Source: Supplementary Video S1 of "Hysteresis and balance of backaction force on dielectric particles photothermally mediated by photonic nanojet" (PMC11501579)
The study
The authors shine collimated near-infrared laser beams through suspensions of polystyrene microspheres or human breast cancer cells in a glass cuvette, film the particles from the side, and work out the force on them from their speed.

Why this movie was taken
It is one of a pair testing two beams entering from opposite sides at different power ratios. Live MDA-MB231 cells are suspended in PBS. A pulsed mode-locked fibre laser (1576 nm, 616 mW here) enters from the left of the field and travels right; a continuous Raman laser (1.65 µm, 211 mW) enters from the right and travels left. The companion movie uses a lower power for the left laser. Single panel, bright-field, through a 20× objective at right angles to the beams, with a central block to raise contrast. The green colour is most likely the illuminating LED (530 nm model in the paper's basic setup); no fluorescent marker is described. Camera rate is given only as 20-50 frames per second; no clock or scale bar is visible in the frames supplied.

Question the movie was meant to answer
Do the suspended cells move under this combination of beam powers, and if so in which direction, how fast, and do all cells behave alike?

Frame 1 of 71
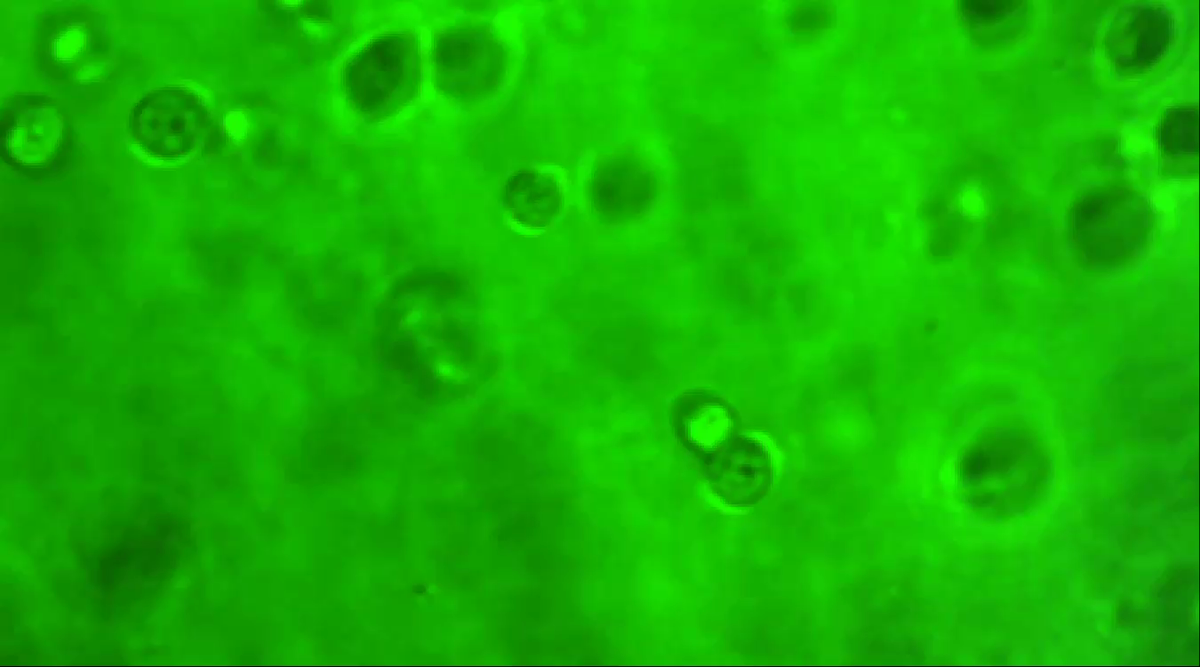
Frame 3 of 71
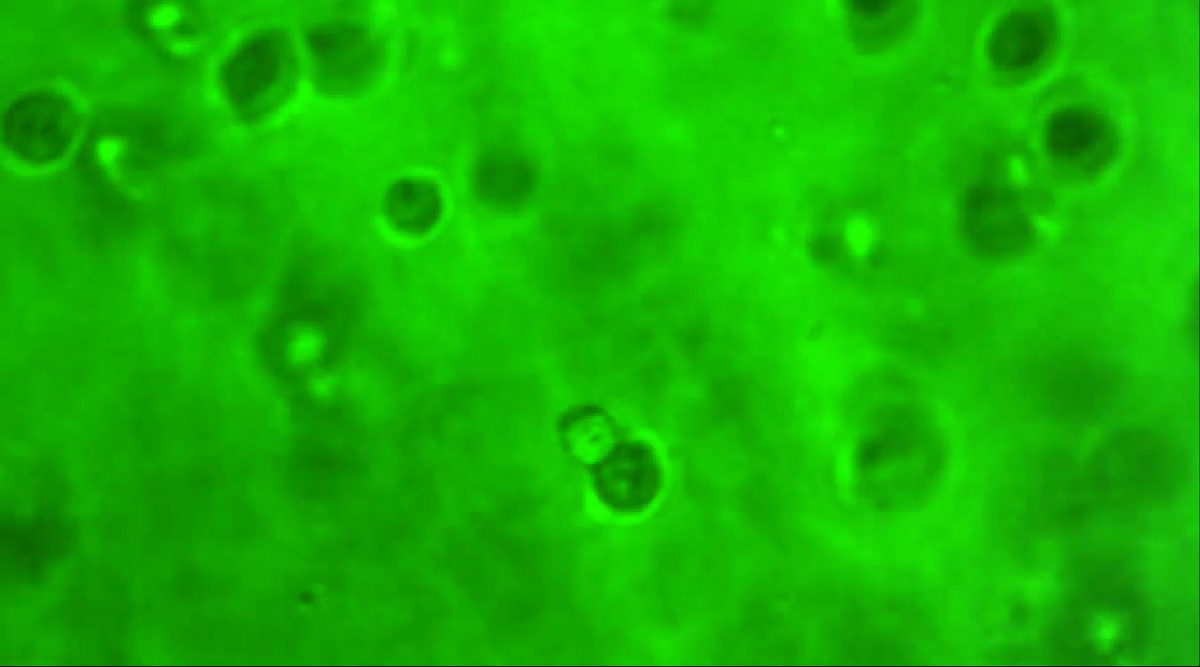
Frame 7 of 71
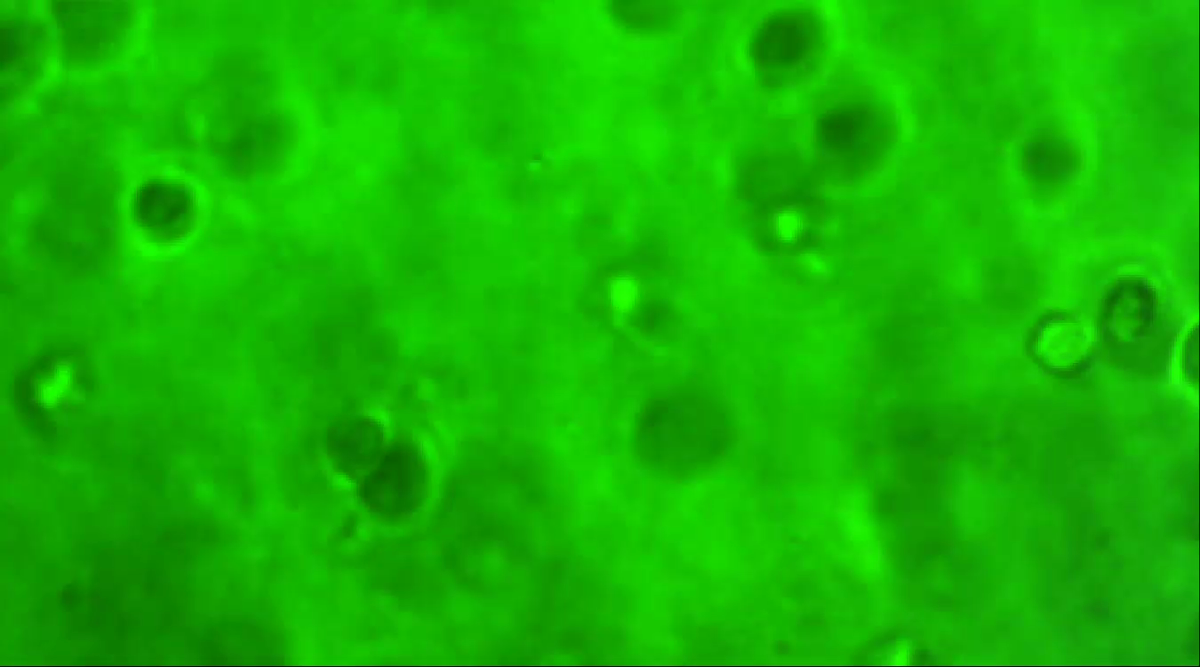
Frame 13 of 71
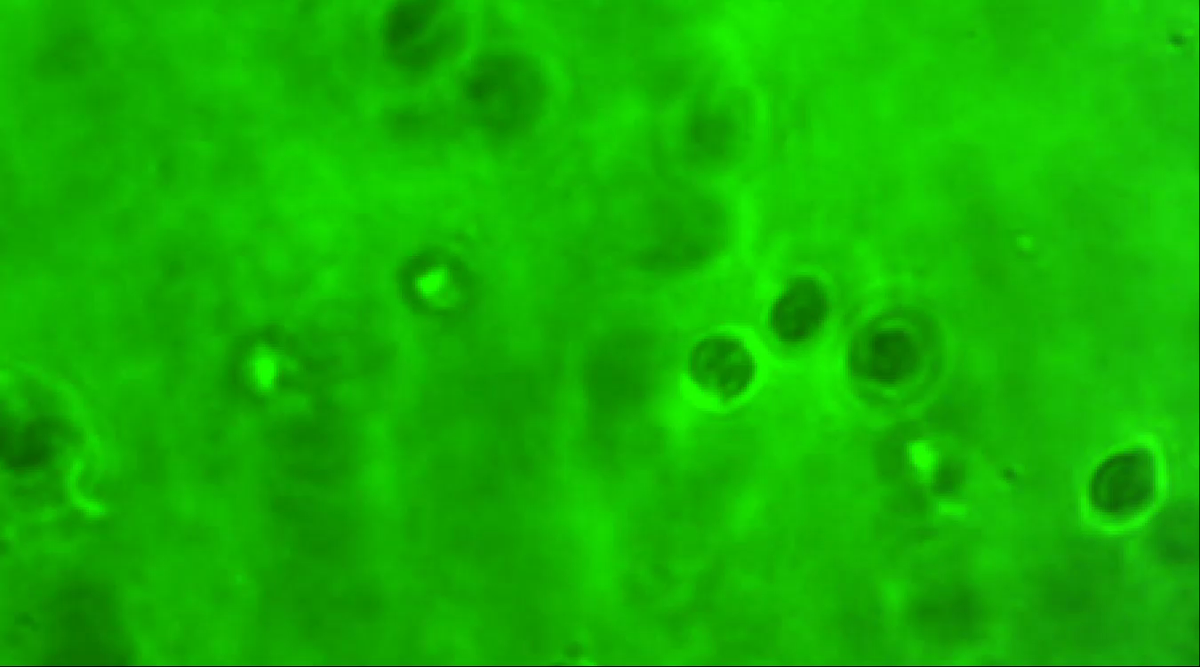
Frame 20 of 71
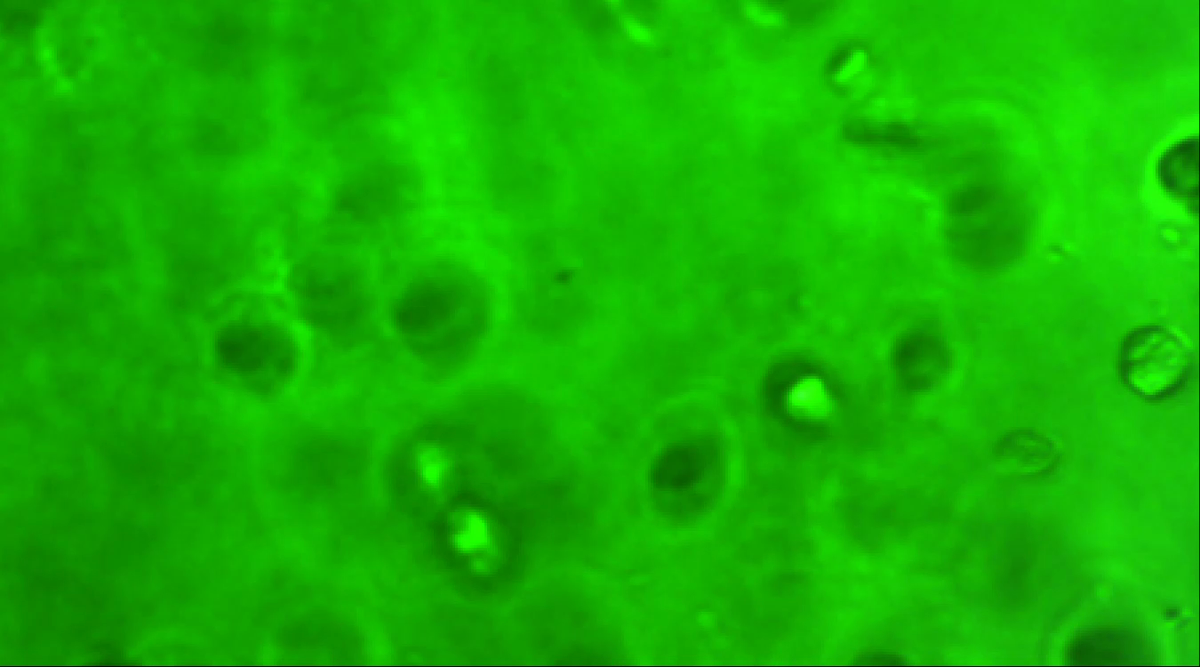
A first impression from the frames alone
The suspension travels against the stronger beam at a nearly size-independent speed. Seen: large cells, small cells and specks far smaller than a cell all move with the 211 mW Raman beam and against the 616 mW pulsed beam. Speeds agree within about 10-20%, and often within a few percent for close neighbours. Established: Stokes drag scales with radius, while intercepted light scales roughly with area, so a direct photon push should make large cells clearly faster than small ones and both much faster than specks. Inference: moving buffer sets most of the speed. A force calculated from raw cell speed by Stokes' law would then mostly measure flow, and its sign need not follow the power balance.

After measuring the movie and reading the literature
Laser-pulled cells and debris drift at one speed
In a movie where cancer cells are said to be pulled toward an infrared laser by a force on each cell, cells and 7 of 7 isolated debris specks move at the same speed to within about 3%, which suggests that moving liquid carries them, although the liquid itself was never measured.

The decisive controls do not exist here: no beams-off movie, no independent measure of liquid velocity, no heavy-water test. What follows is what the movies show without them.

Tumour cells in buffer stream toward the stronger of two infrared lasers. The authors read this as a pulling force on each cell, generated where the cell focuses light behind itself, and calculate it from raw speed by Stokes' law. The first reader noticed that everything seems to travel together.

In S1 that is right. After correcting dropped and repeated frames, 77 of 77 merged objects move left at about 57 pixels per frame. Speed changes by -0.17 pixels per frame per doubling of size, 95% interval -0.5 to +0.2; a test effect as weak as radius to the power 0.05 would have shown as +1.8. Seven of seven isolated debris specks move within about 3% of what a fit to the larger objects predicts. Speed does vary smoothly with position.

S2, at lower left-laser power, is only partly in agreement. Forty of 40 objects move right, toward the now dominant source, specks included. But speeds range from 5.5 to 11.3, and larger objects are slower: -0.70 per doubling, interval -1.14 to -0.14. Merging cell fragments did not remove this. Two clear specks outran the larger-object fit by about 15%. Dark cells are slower and bright-core cells faster than or similar to the specks, which hints at layers of different depth, but that sorting was made afterwards and my defocus measure did not predict horizontal speed in either movie.

The best explanation is that liquid carries everything. Water absorbs strongly at both wavelengths (established); liquid warmed near the stronger beam's window would rise and draw liquid toward it (inference, untested). The paper's curves, read by eye near 0.6 W, agree: forces on 5 and 15 micrometre beads convert back to roughly 490 and 410 micrometres per second, though at 143 mW to about 280 and 195. A per-particle force exactly proportional to radius would also give equal speeds in S1, but should not hold for irregular debris.

I viewed all five figures and the text: direction and parallel motion are reported, speed against size, debris and convection are not. The nearest paper I opened, PMC5662569, already shows water-absorbed infrared light drawing particles to its source by convection. New here is only the size-independence in S1, and its warning that reported forces may mostly measure flow.

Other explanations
1. Photonic-nanojet backaction on each particle (authors). For: direction, reversal, power dependence; S2's object-to-object spread. Against: in S1 it must scale as radius to within about 1% in exponent and act equally on irregular debris. As main driver in S1 about 10%; as a part on top of flow, especially in slower S2, not excluded.
2. Radiation pressure. Against: motion opposes the stronger beam and push depends on size. <2%.
3. Thermophoresis or another size-independent slip. For: equal speeds possible. Against: usual mobilities and gradients give well below 1 um/s (established knowledge), the paper quotes 482 um/s. About 2%.
4. Flow not made by the lasers (loading swirl, room convection, stage drift). For: no beams-off movie. Against: direction reverses between the two movies as the paper's power curves predict; position-dependent speed excludes pure stage drift. About 8-10%.
5. Liquid pushed by light momentum absorbed in water. Against: wrong direction. <2%.
6. Timing artefact. Dropped and repeated frames exist but shift all objects alike.

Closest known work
- PMC5662569 (opened, passages), nearest: 1.48 um light absorbed by water drives convection carrying microparticles toward the fibre, range about 2 mm, peak speed about 1.24 mm/s; with 0.98 um light no heating flow. Same: infrared absorbed by water, motion toward the source, similar speed. Different: tapered fibre in a thin layer, flow is the stated mechanism, beads, no opposing beams. Left as new: size-independence measured on cells and debris in an experiment read as a per-particle force.
- PMC7644619 (opened, passages): heated nanotube cluster; convection drags beads and Jurkat cells in, thermophoresis opposes; speed depends on size through suspension height.
- PMC11501283 (opened, passages): same group and setup, Janus particles at 0.54 mm/s toward the stronger beam, same Stokes method; returned passages show no convection control.
- PMC6858441 (abstract only): laser thermocapillary convection in molten fibre, size- and material-independent.
- PMC7589520 (abstract only): gold particles with convective flows.
- Source ref 43 (ACS Photonics 2020) not read; it may discuss convection.

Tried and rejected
- First shift script failed, rerun; first S2 tracking returned nothing, rerun on every second frame.
- Bright-to-dark switching as depth clock: 3 of 148 and 1 of 130 links, dropped.
- Defocus contrast did not predict horizontal speed in either movie.
- S2 specks: 8.7 and 9.3 against 7.6 and 8.0 from the larger-object fit, i.e. about 15% faster. This went against exact co-motion. Many other small S2 blobs are edges of cells; merging them (70 tracks to 40 objects) did not remove the slope, so my first idea that fragments explain it fails.
- In S2 weak injected size effects (r^0.05, r^0.1) leave the slope negative, so S2 cannot bound a small effect.
- Searches found no published convection critique.

